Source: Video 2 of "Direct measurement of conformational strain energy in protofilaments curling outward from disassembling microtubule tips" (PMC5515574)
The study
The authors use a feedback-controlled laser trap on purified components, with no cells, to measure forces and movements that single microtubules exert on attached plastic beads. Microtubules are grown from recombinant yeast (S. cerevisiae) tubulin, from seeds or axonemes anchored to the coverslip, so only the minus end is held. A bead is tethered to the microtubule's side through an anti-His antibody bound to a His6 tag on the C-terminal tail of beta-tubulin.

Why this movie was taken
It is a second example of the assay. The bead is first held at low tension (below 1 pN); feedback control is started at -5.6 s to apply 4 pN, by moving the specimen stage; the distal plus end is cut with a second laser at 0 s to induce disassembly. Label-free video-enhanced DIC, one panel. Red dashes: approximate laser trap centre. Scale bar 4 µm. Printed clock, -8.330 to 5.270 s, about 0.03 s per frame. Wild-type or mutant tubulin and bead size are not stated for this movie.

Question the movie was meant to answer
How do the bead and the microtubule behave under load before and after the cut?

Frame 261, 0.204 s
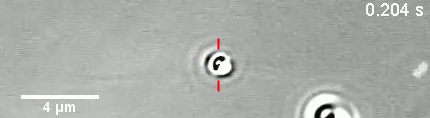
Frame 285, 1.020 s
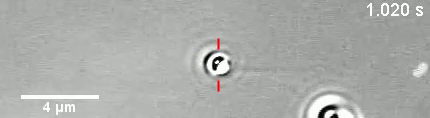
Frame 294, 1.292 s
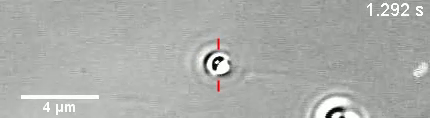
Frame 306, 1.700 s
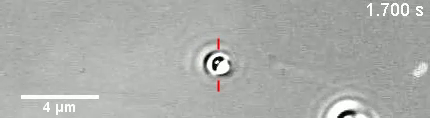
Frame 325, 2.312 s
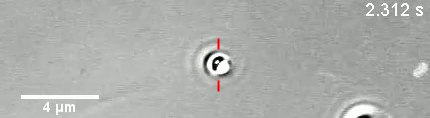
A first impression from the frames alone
The severed piece may be shortening from its new minus end, which my notes treated as probably stable. Seen: from about 0.6 to 3.6 s the bead-facing end of the faint piece stays roughly 1.5-3.5 µm from the bead, or moves slightly away, while the stage travels about 3.4 µm, mostly anchor-ward. Established: fluid in a closed chamber moves with the stage, so a free polymer of fixed length should be carried anchor-ward. Inference: in the chamber's frame, the bead-facing end has therefore receded by several micrometres. After the stage stops at about 3.5 s, the visible end seems to recede further along nearly the same slanted track (3.71, 4.08, 4.49 s) until only a trace remains at 5.27 s. By eye both phases suggest roughly 1.5-2 µm/s or a little more, similar to the anchored plus end, and a piece of about 9 µm would then be nearly gone by the end. The large late rotation (nearly horizontal to roughly 45 degrees within about 2 s) is also easier to explain for a shorter rod, because rotational diffusion rises steeply as length falls. Newly cut minus ends are usually reported as stable, so fast minus-end loss in yeast tubulin would be notable. Axial diffusion, residual flow, defocus, or a different polymer could each imitate it, and the distal end is off-field or too faint to see.

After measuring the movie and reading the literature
Cut microtubule piece drifts; fast shortening not shown
In one movie the loose piece of a laser-cut microtubule seems to recede from its cut end, but drift, turning and loss of focus explain this better than fast shortening, though slower or delayed shortening cannot be ruled out.

Three tests the question needs could not be made: both ends followed together, fluid velocity beside the piece, and a repeat. This rests on one freed piece in one movie; 0 of 2 other movies could test it.

When a microtubule is cut, the anchored part gains a new plus end, which falls apart within seconds, and the freed part gains a new minus end. The first reader suggested the freed part also shortens from that minus end, at 1.5-2 µm/s.

What is seen is partly right. After background subtraction the piece is clear. While the stage carries the chamber about 3.5 µm toward the anchor, its bead-facing end stays near one image position. After the stage stops, the visible end withdraws for about a second.

Four measurements speak against fast shortening.
1. From 0.05 to 0.85 s, stage still, the end stays at 174-186 px in 7 of 7 blocks; the proposed rate needs 23-31 px. Bead rings limit this, and no inserted-recession control was run.
2. The far tip is in the field, so starting length is about 7.5-9 µm. At 3.6 s, clear of the label, 4.5 µm is visible before the border, capping mean loss from the cut at about 1.2 µm/s. About 6 µm at 3 s would cap it near 1.0, but part crosses the label. A delayed start loosens these caps to about 1.3-1.6.
3. The late withdrawal fluctuates, then levels off. The middle stretch fades to background around frames 401-403 and a line returns at 410-413. Lost polymer would not come back; defocus would. It happened once, and identity is inferred.
4. Angular steps in frames 363-404 match about 8 µm and are half those expected for 5 µm. Wall drag or sticking could mimic this, and the jump at 406-409 lies outside it.

Against my own reading: a full-length rod in fluid moving with the stage must have lagged about 3 µm, about 1.7 standard deviations; the withdrawal in frames 364-391 (2.2 µm) is about 2.2; and the turn between frames 347 and 363 about 1.8. Lagging fluid, visibility changes or slow shortening could each contribute. Texture moving with the stage may be coverslip-bound. Slow or delayed loss is not excluded.

The source passages and opened figures treat only the anchored part, as do passages of the 2022 follow-up PMC9799970.

Conclusion: the retreat is best read, as inference, as diffusion, rotation, defocus and cropping. Fast minus-end loss is not supported; interest is low.

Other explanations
(a) Minus-end loss at 1.5-2 µm/s, as proposed: about 4%. For: lack of carry; withdrawal at 3.6-4.4 s. Against: static end at first, 4.5 µm left at 3.6 s, levelling off after frame 391, slow angular steps. If loss began only at about 0.85 s, lengths alone exclude this range only narrowly.
(b) Slower or delayed minus-end loss, about 0.3-1.4 µm/s: about 14%. For: it reduces the required lag and withdrawal; span of about 6.8 µm at 311-315. Against: that span crosses the label; angular steps favour about 8 µm, though wall drag or brief sticking could slow a shorter rod. Not excluded.
(c) Fluid lagging the stage or residual flow: compatible with the best explanation; untested.
(d) Plus-end shortening: about 5%; far end hidden or off-field after about 2 s.
(e) A different polymer entering view: about 5%; track mostly continuous through frames 281-330, but contrast is weak at 285-290, 306, 355-361 and 401-407, so identity, especially of the line at 410-415, is inferred.

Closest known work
Nearest opened: PMC9799970 (passages): same assay, yeast and bovine tubulin, laser-trimmed plus ends measured; passages found do not report freed pieces or new minus ends. PMC10450741 (passages): severing creates fresh minus ends that KIF2A slowly depolymerises; different tubulin, depolymerase present. PMC10945504 (one passage): polymerisation at both ends; no severing result there. PMC5079405 (passages): review; no severed-end measurement in them. Stability of newly cut minus ends (Walker 1989; Tran 1997) is from memory; neither was returned by searches. Nothing is left as a demonstrated new result; yeast cut-minus-end rate remains an open question here.

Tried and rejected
Whole-movie median background (ghost lines), replaced by phase-specific backgrounds. Free debris as flow marker: texture moves about 0.85 px/frame with the stage but may be coverslip-bound. Far end in frames 286-320: hidden by scale bar and label. Line fits at frames 387-407 are low-contrast and weigh little, for or against. Video 1 as a repeat: piece not followable. Not run: inserted-recession control for the static-end test; simulation of fitting error and wall drag for the angular test.

